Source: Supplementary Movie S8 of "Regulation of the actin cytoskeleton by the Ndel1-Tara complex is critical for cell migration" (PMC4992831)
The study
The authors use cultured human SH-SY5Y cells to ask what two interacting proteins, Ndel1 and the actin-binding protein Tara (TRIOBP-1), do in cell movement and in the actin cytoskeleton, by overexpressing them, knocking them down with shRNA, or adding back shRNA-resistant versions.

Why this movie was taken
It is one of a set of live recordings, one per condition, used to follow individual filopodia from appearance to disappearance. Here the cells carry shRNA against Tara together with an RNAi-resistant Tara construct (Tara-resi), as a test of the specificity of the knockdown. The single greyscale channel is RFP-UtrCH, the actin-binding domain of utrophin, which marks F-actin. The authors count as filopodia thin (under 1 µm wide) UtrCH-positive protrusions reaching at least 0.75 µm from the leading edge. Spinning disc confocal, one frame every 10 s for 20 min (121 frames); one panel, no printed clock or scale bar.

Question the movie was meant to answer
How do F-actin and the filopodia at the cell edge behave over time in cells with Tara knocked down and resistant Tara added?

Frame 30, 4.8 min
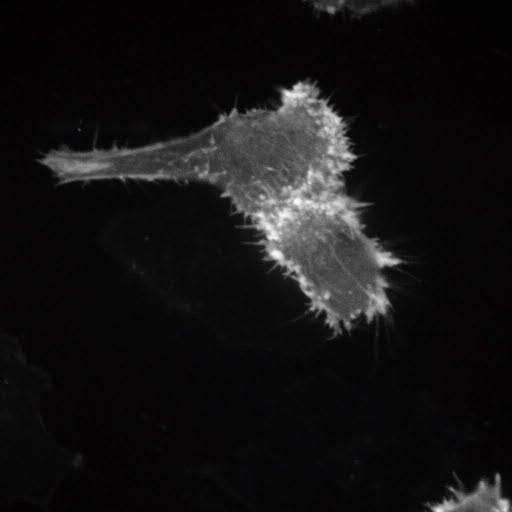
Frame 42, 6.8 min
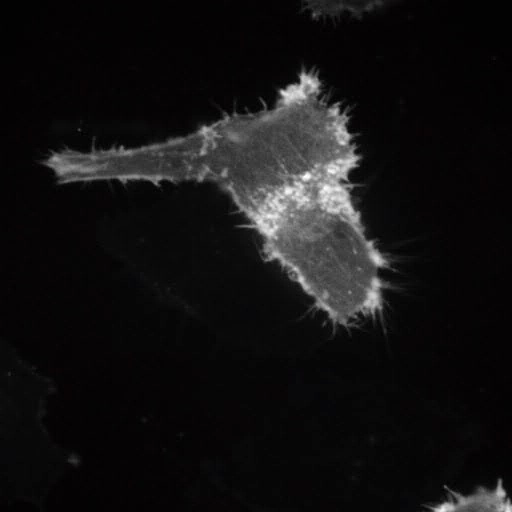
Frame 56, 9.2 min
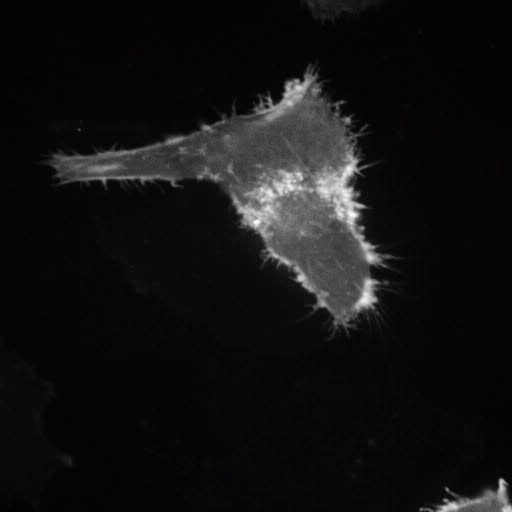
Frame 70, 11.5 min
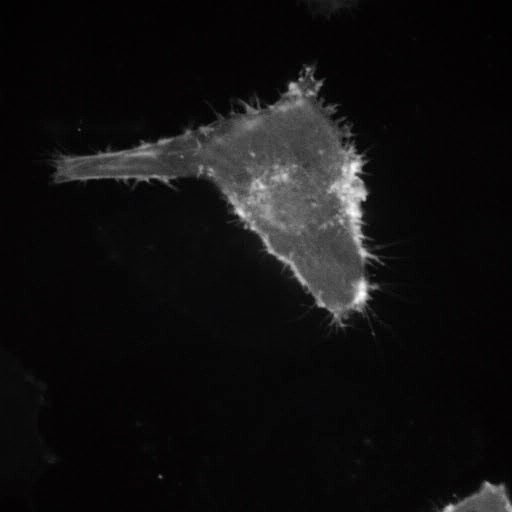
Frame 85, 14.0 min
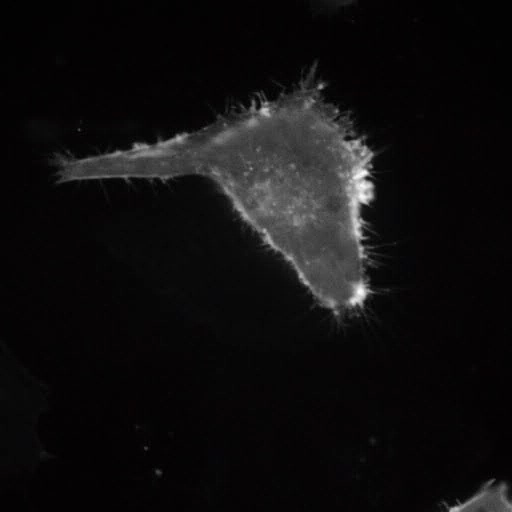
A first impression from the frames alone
The waist belt splits in two: the inner half becomes a granular disc and the outer half joins the flank ruffle. Seen: the belt is continuous and dense at 6.2 to 8.0 min. It becomes an arch cleared from below by about 9 min and shows a dim gap by 9.7 to 10.2 min. By 10.8 to 11.3 min one cluster of puncta lies centrally while the other sits against the outer flank, where the bright ruffle then builds up. The notes describe fragmentation, but not this two-way partition or the possible handover of actin to the flank. Inference: the outer part may slide into the edge cortex, or belt disassembly may release monomer and nucleators that the nearby edge uses. It could also be simple dispersal with independent ruffle onset, seen in a changing optical section.

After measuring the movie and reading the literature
Dotted actin arc spreads outward to cell edge
In one recorded event, a bright actin belt that seems to break in two is better described as an arc of actin dots spreading steadily outward for about ten minutes, with one arm reaching the cell edge and the other fading inside the cell.

This concerns one event in one movie. The first reader saw an F-actin belt part into two clusters, one becoming a central disc, the other joining the flank. The parting is real: the belt is continuous at frames 38-48, gapped at about 59-64 and divided by 65-71, and an edge-aligned kymograph shows a V whose outer branch meets the edge near frame 60.

The tests that would settle the mechanism are missing. I did not count dots born ahead of or lost behind the front, and the movie has no side view, actin photoactivation or inhibitor.

What is seen favours a spreading arc. From a point inside the arch, the belt has been moving outward since about frame 10, at 3.9-5.3 pixels per minute in 4 of 5 sectors; in the fifth, the crown, it fades and leaves the gap. The two halves are the arms of that arc. Texture inside the band moves at only -0.05 to 1.5 pixels per minute in all five sectors, though the same measurement recovers most of a synthetic 5. I infer advance mainly by turnover. Against this, five near-edge tracks move outward at 2.9 pixels per minute, inner tracks drift with the inner arm at about 1.8, two coarse patches move faster, and match quality falls with lag. Some sliding is therefore likely to contribute.

The inner half does not become the disc: grain is present under the arch earlier and the disc's mean signal only declines.

Nor does the belt clearly feed the flank. Edge excess rises from about 21k to 56k over frames 36-61 and is then flat, while most deep signal is lost later. Whether the arm's arrival triggers the ruffle is unproved: the edge peaks after the zone just inside in 9 of 10 row strips, including strips the belt does not cross, and rows 220-250 brighten without a lead. An independent ruffle remains possible, as does a moving contact between two cells.

None of five other movies shows the full event. Wandering dotted patches appear by eye in the control and the Ndel1 knockdown, so Tara dependence is unsupported.

The source paper measures edge filopodia only; Fig. 5 and Fig. S5 do not show the arc. The nearest paper opened, PMC4370635, already describes rosettes expanding as waves and merging with the periphery in breast cancer cells; PMC3206032 and PMC12380181 describe wave propagation and edge protrusion. What is left as new is a single probable case in neuroblastoma cells.

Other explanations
1. Bodily sliding of the outer belt into the edge: about 15% as the main cause. For: the V kymograph, five near-edge tracks at 2.9 px/min, two fast PIV patches. Against: band texture at -0.05 to 1.5 px/min while the band moves at 3.9-5.3.
2. Belt breakdown feeds the nearby edge: about 5% as the main cause. Against: the edge is flat from about frame 61, before most deep loss. A minor share is not excluded; imaging cannot separate it.
3. A moving contact or overlap between two abutting cells: about 15%. For: two lobes with a notch that fills at about frames 20-35, later one smooth outline. Against: the front crosses much of the upper lobe and leaves no boundary. One cell or two is unsettled, and a wave could run along a contact.
4. Focus or section change alone: about 5%. For: basal fibres fade, specks appear from about frame 67. Against: the lateral front is already moving by frame 10.
5. Independent flank ruffle: compatible with a propagating band and not excluded; supported by edge brightening in rows 220-250. In-place dispersal of the belt alone is contradicted by its translation.

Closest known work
PMC4370635 (opened): nearest. In MDA-MB-231 cells with hyperactive ARF6, ventral cortactin/F-actin rosettes expand outward as waves, disassemble in minutes and, near the edge, often merge with the peripheral membrane. Same: outward spread over minutes and meeting the edge. Differs: cell type, ARF6/EGF stimulus, TIRF-proved ventral position, markers.
PMC3206032 (opened): ventral F-actin waves in U2OS at 1.61+-1.06 um/min, propagating by polymerisation and treadmilling, with stationary integrin speckles. Differs: cell type; my speed cannot be compared without a scale.
PMC12380181 (opened): review; ventral waves cause protrusion on reaching the edge; cites reports in neurons and cancer cells.
Titles and abstract openings only: PMC6413885, PMC7140849, PMC10202956, PMC5765046.
One SH-SY5Y search and one Tara/TRIOBP-1 search returned no report of such waves. Left as new: only the cell type and the arc's uneven fate, in one event.

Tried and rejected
Fixed-row kymographs alone: they confuse outward movement with upward movement of an arch. Whole-pixel PIV: too coarse, and it gave two fast outward patches that the finer analysis did not examine one by one. Edge-versus-interior timing: near-edge-before-edge peak order appears in 9 of 10 strips and so is not evidence for the band's arrival; I dropped it as support. Belt-to-flank mass balance: not found. Ring-angle kymographs of other movies: affected by shape change, descriptive only.

